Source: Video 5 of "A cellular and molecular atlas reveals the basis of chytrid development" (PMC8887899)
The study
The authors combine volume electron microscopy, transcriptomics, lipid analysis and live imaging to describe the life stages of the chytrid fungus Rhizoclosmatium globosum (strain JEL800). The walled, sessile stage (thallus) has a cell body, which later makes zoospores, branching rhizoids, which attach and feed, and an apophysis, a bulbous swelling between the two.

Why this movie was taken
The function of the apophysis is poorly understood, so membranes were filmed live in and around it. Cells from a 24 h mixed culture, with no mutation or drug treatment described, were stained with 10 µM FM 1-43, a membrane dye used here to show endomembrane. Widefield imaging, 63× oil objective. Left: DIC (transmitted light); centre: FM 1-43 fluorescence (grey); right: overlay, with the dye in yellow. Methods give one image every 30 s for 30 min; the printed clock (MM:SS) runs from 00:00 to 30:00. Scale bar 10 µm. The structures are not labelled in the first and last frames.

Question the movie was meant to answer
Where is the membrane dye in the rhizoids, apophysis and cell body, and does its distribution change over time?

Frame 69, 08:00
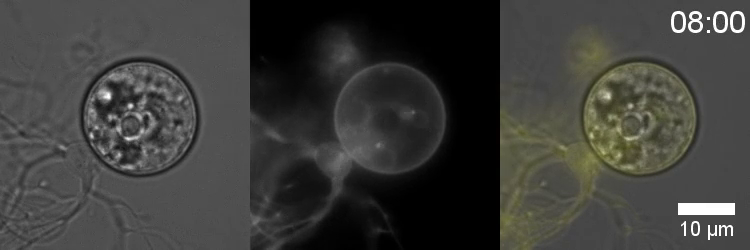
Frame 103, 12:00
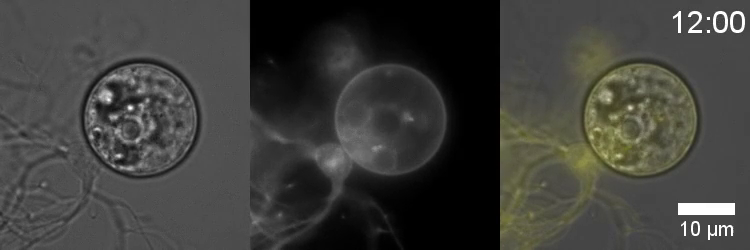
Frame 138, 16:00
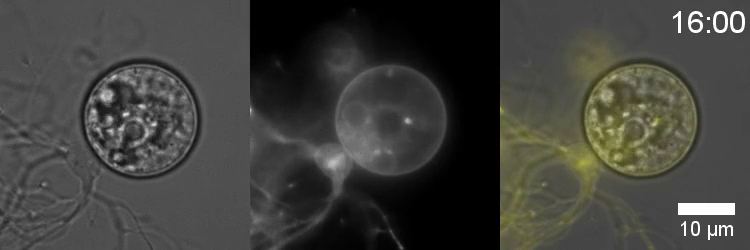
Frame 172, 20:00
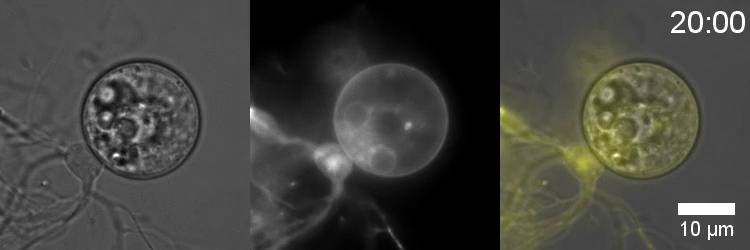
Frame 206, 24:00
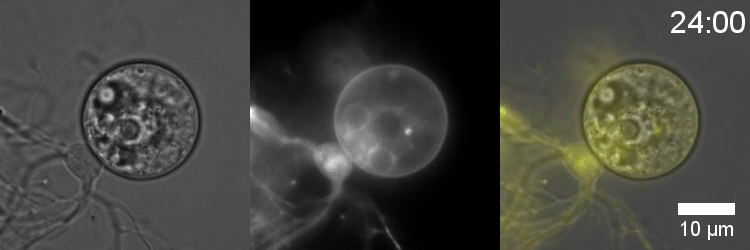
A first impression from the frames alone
A fixed cortical membrane patch forms opposite the apophysis and matches a small dark spot in DIC. Seen: a faint dye patch, about 1 µm across, appears just under the outline by about 08:00, brightens slowly and stays at the cortex to 30:00, unlike the wandering puncta. Late DIC frames show a small dark spot at about the same place. The notes never mention it. Established: chytrid sporangia release zoospores through a localised discharge site. Inference: this could be an early exit site or a stable cortical membrane infolding, giving the cell body a second pole besides the apophysis. A docked endosome or vacuole is also possible.

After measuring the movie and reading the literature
A dyed body beneath the chytrid cell surface
In the one fungal cell filmed, a small membrane-dye-stained body about 1 to 1.5 µm across brightens just under the cell surface and creeps slowly along it; it is most likely an ordinary vacuole or endosome taking up dye, and nothing shows it is where spores will exit.

What is missing comes first. This is one patch in one of one filmed cell, no other movie opened contains live membrane dye, and the tests that would identify it (z-stack, organelle marker, following the cell to spore release) cannot be run. Only position, brightness and movement are seen; identity and cause are inferred.

A membrane-dye-positive spot does lie just beneath the upper edge of the cell body. After fitting the outline and unwrapping the periphery, its contrast is 0.19-0.24 in each time block after 8 min, against control maxima of 0.066 or less. It beats the strongest control position in 27 of 27 printed images from 04:00, though not in one of four earlier images. Those controls cover less than half the circle; a large vacuole's rim elsewhere comes close to it late on.

Several details of the first reading change. The spot is visible from about 04:00. It gains dye until about 16 min, then stops standing out more as the interior brightens. It is not fixed, shifting about 11 degrees or 2 µm along the edge; whether it slides past its neighbours or is carried with them is unsettled, because rotation estimates for nearby cytoplasm disagree (1.5-3.5 degrees directly, 2.5-8 summed). It is calmer than the single inner punctum tracked. Its centre is 1.1-2.0 µm deep, resolved from the membrane at some times only. It lies about 130 degrees from the apophysis junction.

In DIC a round body occupies the place, clear from about 17 min and drifting in parallel. Its darkest point is usually about 0.9 µm from the dye centre, so the match is with the whole body rather than the dark dot. Other dark peripheral spots lack comparable dye. Focus changes late, so growth from about 1 to 1.5 µm may be partly optical.

The most economical explanation is a small vacuole or late endosome. Large vacuoles of this cell gain stained rims meanwhile, and immature thalli average about 70 vacuoles and 53 peripheral bodies. Against it, the patch looks filled rather than ring-like. A membrane invagination, of a kind known in other fungi, remains possible.

The exit-site idea is not supported: the spot moves, and the plug measured in one mature sporangium is far larger (49.7 µm3). None of five immature thalli shows a plug in surface view, and no wall change or cleavage is visible here. This does not exclude a tiny precursor.

The paper passages and figures examined discuss this movie only for apophysis traffic. The finding is minor.

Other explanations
(a) Plasma-membrane macro-invagination (lomasome) or large peripheral body: about 15%. FOR: long life near the cortex, slow movement, no clear gap from the rim at 4, 16 and 20 min; such invaginations label with a styryl dye and enlarge during observation in other fungi. AGAINST: centre 1.1-2.0 µm deep, it moves, and a dip separates it from the rim at 8-12 and 24 min. Needs a z-stack; untested.
(b) Early exit site or discharge plug: about 3%. The required test, release at this spot, cannot be run. FOR: it is on the far half of the cell from the apophysis, and the paper calls the pore anteriorly oriented. AGAINST: it moves about 2 µm; it is 1-1.5 µm wide, whereas the plug measured in one mature sporangium is 49.7 µm3 and about 45% of its width in Video 6 (by eye); no plug is drawn in the surface views of 5 of 5 immature thalli; no wall thickening or zoospore cleavage is visible here. A tiny early precursor is not excluded.
(c) Lipid globule or lipid-containing vacuole: about 8%. FOR: most thallus lipid is inside vacuoles and lipid globules can be refractile in DIC. AGAINST: no specific evidence; no lipid stain here.
(d) Focus drift, out-of-focus light or compression as the whole explanation: about 4%. AGAINST: the patch beats controls in 27 of 27 printed images from 04:00 and moves with a DIC body. FOR: late change of size coincides with changing DIC focus.

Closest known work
PMC9781077 (nearest; opened, passages read): a styryl dye in basidiomycete hyphae labels large plasma-membrane invaginations easily mistaken for endosomes and vacuoles; it summarises the usual labelling order of cortical spots, small vesicles after 5-10 min, vacuoles from about 15 min. Same: dye-positive bodies at the cortex that load or grow over tens of minutes. Different: phylum, cell type, dye, z-stacks and EM. Left as new: only that one such body is followed live in one chytrid thallus.
PMC8887899 (source; passages read, figures viewed): same species and dye; many vacuoles and peripheral bodies, and a discharge plug in a mature sporangium; no single peripheral compartment followed live in the passages read.
PMC7213984 (opened, passages read): Spizellomyces sporangia have cortical actin patches, linked in fungi to endocytosis and wall deposition, and develop discharge papillae during cellularisation. Different: actin marker, no membrane dye.
PMC12818911 (opened, passages read): Batrachochytrium zoospores have contractile vacuoles; walled sporangia hold turgor. No fill-and-empty cycle was seen here.
PMC12115818 (opened, keyword search): nothing relevant returned.

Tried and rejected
Two early rim fits used a wrong y position and converged on interior structures; discarded and redone (then 13-14; crops in checks were off target). The 2-D Gaussian fit diverged at 3 min and is unreliable at 0 min; neither is used. The DIC minimum search jumped to another spot at 13 min. Channel misregistration as the cause of the 0.9 µm dye/DIC offset was tested and rejected up to 27 min; DIC shear is a likely cause, not proved. Whole-cell or regional rotation as the cause of the drift was tested and is not settled: estimates disagree. Focus drift as the cause of late growth was not separately tested.

